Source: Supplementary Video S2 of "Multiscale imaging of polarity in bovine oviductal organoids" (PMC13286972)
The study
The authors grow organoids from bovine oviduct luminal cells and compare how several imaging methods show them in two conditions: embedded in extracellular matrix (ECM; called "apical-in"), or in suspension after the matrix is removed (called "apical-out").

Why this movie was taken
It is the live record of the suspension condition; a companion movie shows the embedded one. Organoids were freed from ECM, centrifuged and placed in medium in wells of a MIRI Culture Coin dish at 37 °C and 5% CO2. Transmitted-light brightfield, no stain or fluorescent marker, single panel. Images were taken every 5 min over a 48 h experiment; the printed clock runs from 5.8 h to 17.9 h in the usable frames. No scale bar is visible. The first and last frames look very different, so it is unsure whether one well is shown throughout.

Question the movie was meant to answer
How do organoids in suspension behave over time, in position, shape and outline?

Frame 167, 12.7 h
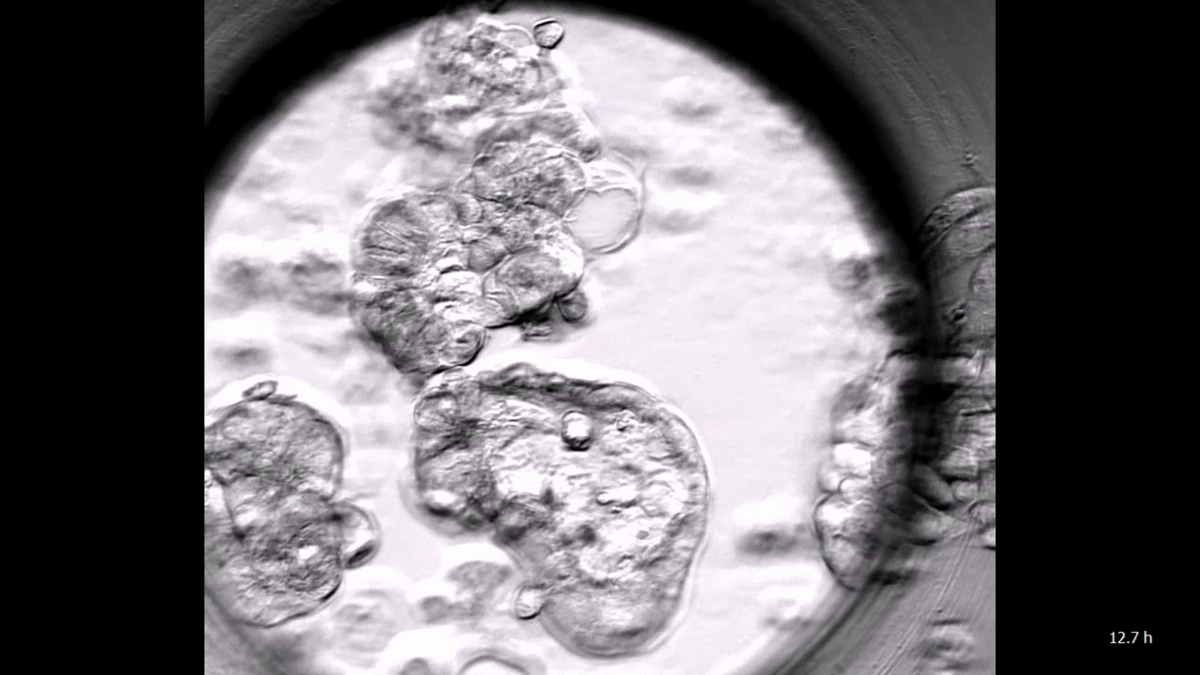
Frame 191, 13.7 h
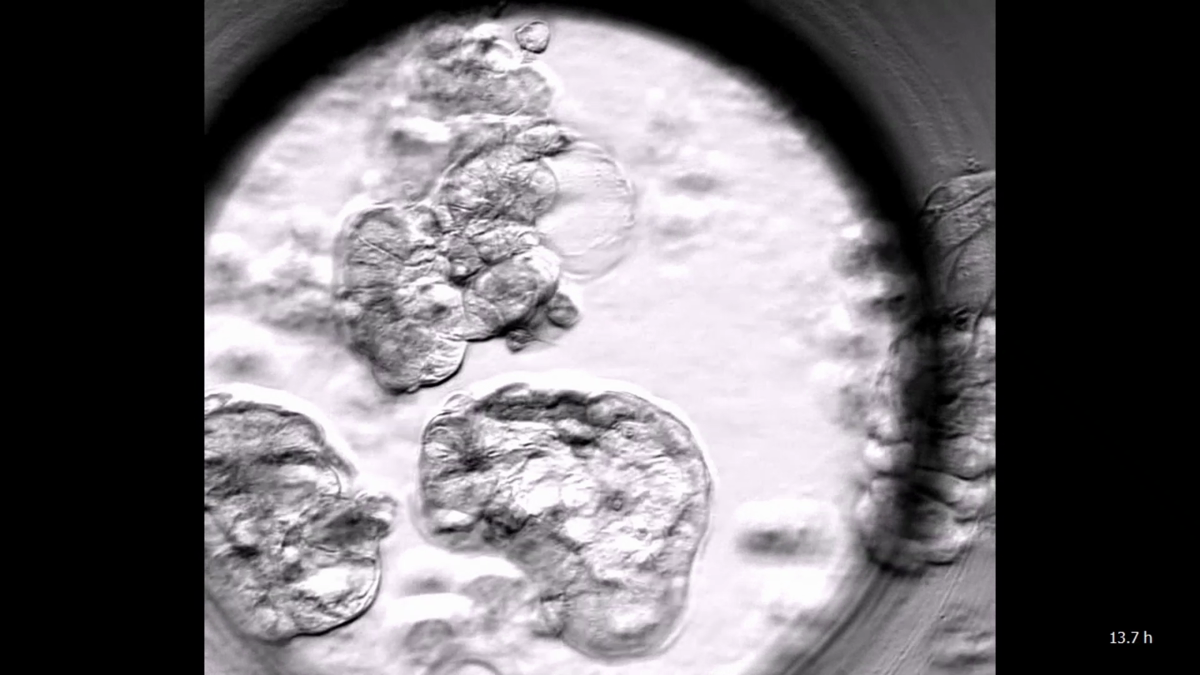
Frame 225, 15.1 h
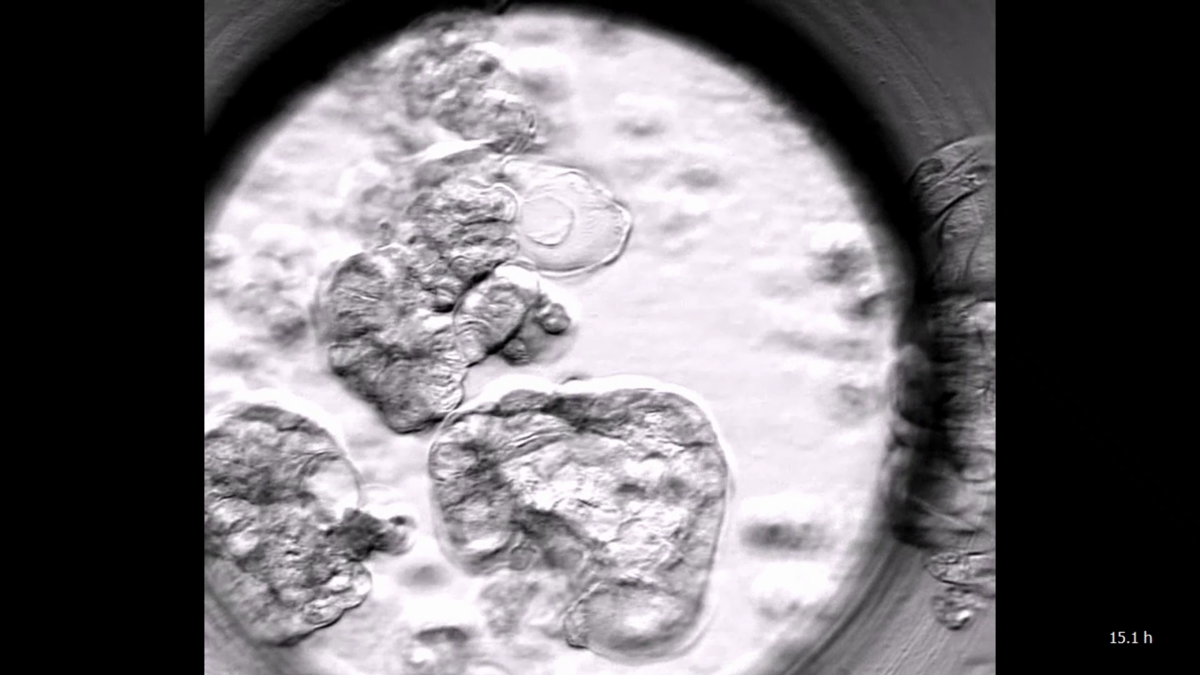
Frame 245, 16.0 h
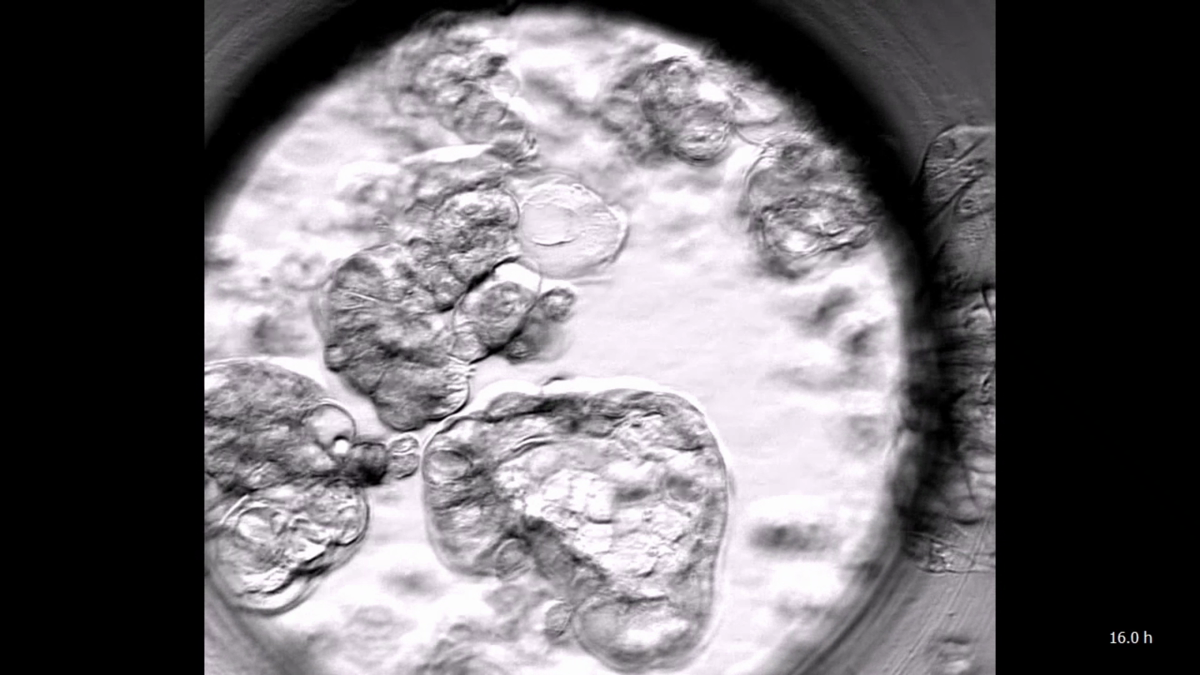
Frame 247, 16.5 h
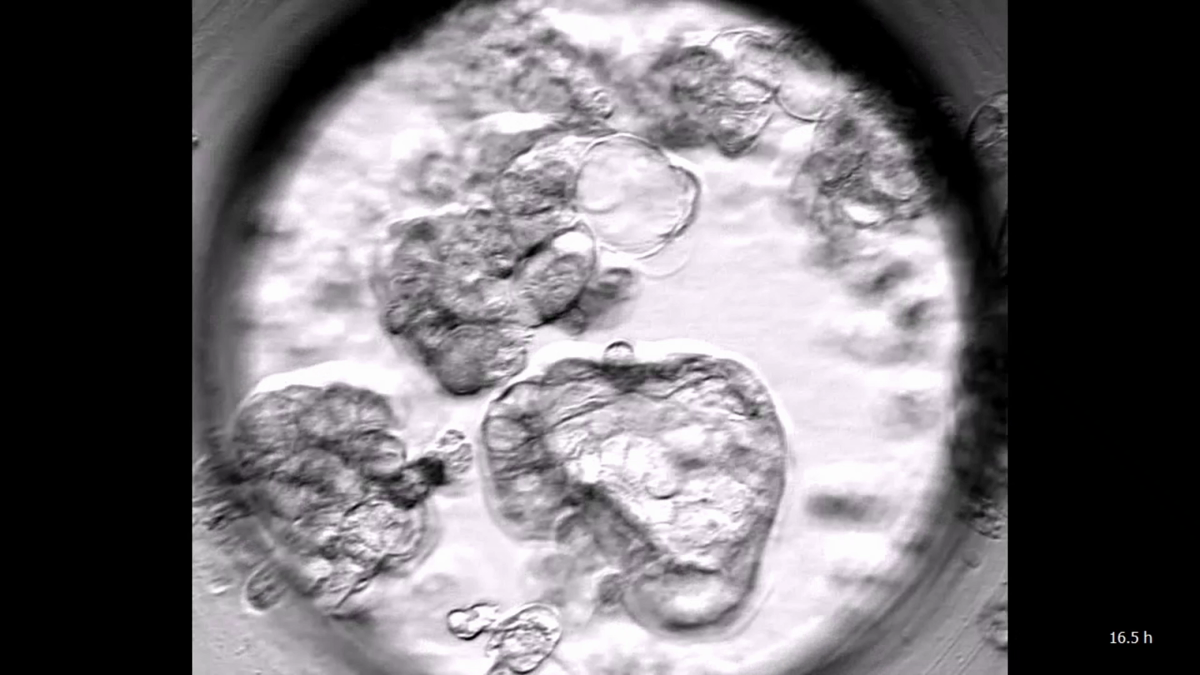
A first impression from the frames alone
New vesicles repeatedly arise inside the old blister and seem to replace it. Seen: a rounder vesicle lies within a slack outer membrane at 12.6-12.7 h. A round vesicle against the cell mass enlarges inside the blister at 14.5-15.1 h. After a shrinkage, an inner wall fills nearly the whole blister at 16.5-17.3 h. The same topology recurs at the same attachment site. Inference: one fluid source at the cell mass may inflate successive compartments, each displacing the previous thin wall, like serial ballooning. A single cycling sac would not explain two walls. Overlapping sacs in projection remain possible.

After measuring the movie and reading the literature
Clear blister shrinks and refills, showing nested outlines
A clear bubble on one floating cow-oviduct organoid shrinks and refills and at times shows outlines one inside another, but in none of three episodes do the frames show a new bubble growing until it replaces the old one.

The tests that would settle this, optical sections and dyes filling each space, cannot be run on one brightfield plane. Everything below comes from one sac on one bovine oviduct organoid in one well.

The first reader saw round vesicles inside a clear blister at three times and proposed that new vesicles arise and replace the old wall. More than one outline is indeed visible in 3 of 3 episodes. Replacement is seen in 0 of 3.

In the first episode the full sac already shows an inner line at about 12.2-12.4 h, though part of it may be a defocus fringe. Both outlines then shrink: rough hand-fitted areas fall from 9537 to 5881 px2 outside and from 6069 to 2287 px2 inside, and the inner one refills to 3524 px2 while the outer hardly changes. The vesicle at 12.6-12.7 h is therefore better read as an existing compartment that shrank and refilled. The refilling alone would also fit the reader's idea. An outer membrane stands off again at frames 181-195.

In the second episode an outline appears against the cell mass at about 14.2-14.4 h, flattened, with no traced precursor. Its traced area rises from 2165 to 2900 px2 over frames 207-211, then falls with scatter to 1941 px2 at 225 and 2037 at 233. There is no net enlargement across the claimed period, but volume is unknown. Whether it budded, unfolded after the collapse at frame 197, or came into view cannot be told.

The third episode is the only one in which an inner wall nearly fills the sac, and it spans jumps in the clock from 16.0 to 16.5 and 17.3 h. Before the gap a second line already ran inside the main wall beside the small vesicle; afterwards a small arc remains within the large wall. The large wall cannot be identified with the grown vesicle. By 17.6-17.9 h a membrane lies beside the sac, overlapping it in projection.

The best reading is a persistent compartmented sac that deflates and refills beneath a slack cover (inference, about 55%); overlapping sacs are the main rival (25%). Wall identity and fluid source are untested.

The embedded movie shows no such blister in its one clear organoid, a weak control. The paper reports 'periodic expansion and contraction' here without mechanism; Figs 3, 4 and 7 were opened, and Fig. 3B shows clear sacs without comment. The nearest paper opened, PMC7903752, describes inflation and collapse cycles in other organoids. What may be new is an inner compartment refilling within an outer membrane, measured once.

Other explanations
1. Overlapping neighbouring sacs at different heights. For: a pale membrane lies beside the sac at 257-263; the organoid is lobed and shifts in depth. Against: the inner outline stays inside the outer over 163-169 and 207-233. About 25%, and a likely contributor to episode 3.
2. Serial ballooning, each new vesicle replacing the last wall (first reader). For: recurrence by the same lobe; inner refilling at 163-169; fresh appearance at 203-207 and early rise to 211. Against: 0 of 3 episodes shows replacement; no net growth over 211-225; the only large step falls in the unrecorded interval. About 12%.
3. Optical fringes or one folded wall. For: tight parallel lines in the full sac, visible wrinkles at 181 and 195. Against: wide separation in episodes 1 and 2. About 8% for the whole pattern.
4. Change of well or splice: does not explain episodes 1 and 2, which lie in continuous footage; the same organoids are recognisable after the 246->247 jump.

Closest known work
PMC7903752 (opened, passages), the nearest: pancreas and cholangiocarcinoma organoids inflate, suddenly collapse and re-expand (size oscillations), and fuse. Same: inflation and collapse cycles. Differs: in matrix, and no second nested wall in the passages read. Left as possibly new: an inner outline that shrinks and refills inside an outer one, seen once, in one sac.
PMC12368830 (opened): reviews oviduct explants that form cavities in suspension and progressively collapse. Same tissue and floating state; no nested walls in passages read.
PMC11494963 (opened): floating bovine oviduct spheroids gain a cavity by 72 h, apical side out; no nested walls in passages read.
PMC12238380 (opened): several lumens nucleate and fuse in epithelial cysts; multi-compartment, but they merge.
PMC12307977 (opened): live imaging of bovine and ovine ileum organoid inversion; debris release and shrinkage, no blisters in passages read.
Blastocyst collapse and re-expansion: abstract only, PMC6334947.

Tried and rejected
Kymographs along fixed rays: showed sac shrinkage near frames 160, 180 and 195 but drift mixed the two walls, so no numbers taken. Automatic contour at 213 jumped and was discarded; 217 and 223 wander outside the visible rim. Ellipses at 239-249 fit poorly, so no episode 3 areas are claimed. First duplicate-frame script failed and was rerun. One blister sheet was mis-cropped and remade. Left-organoid crops useless. No pixel size, so no microns.

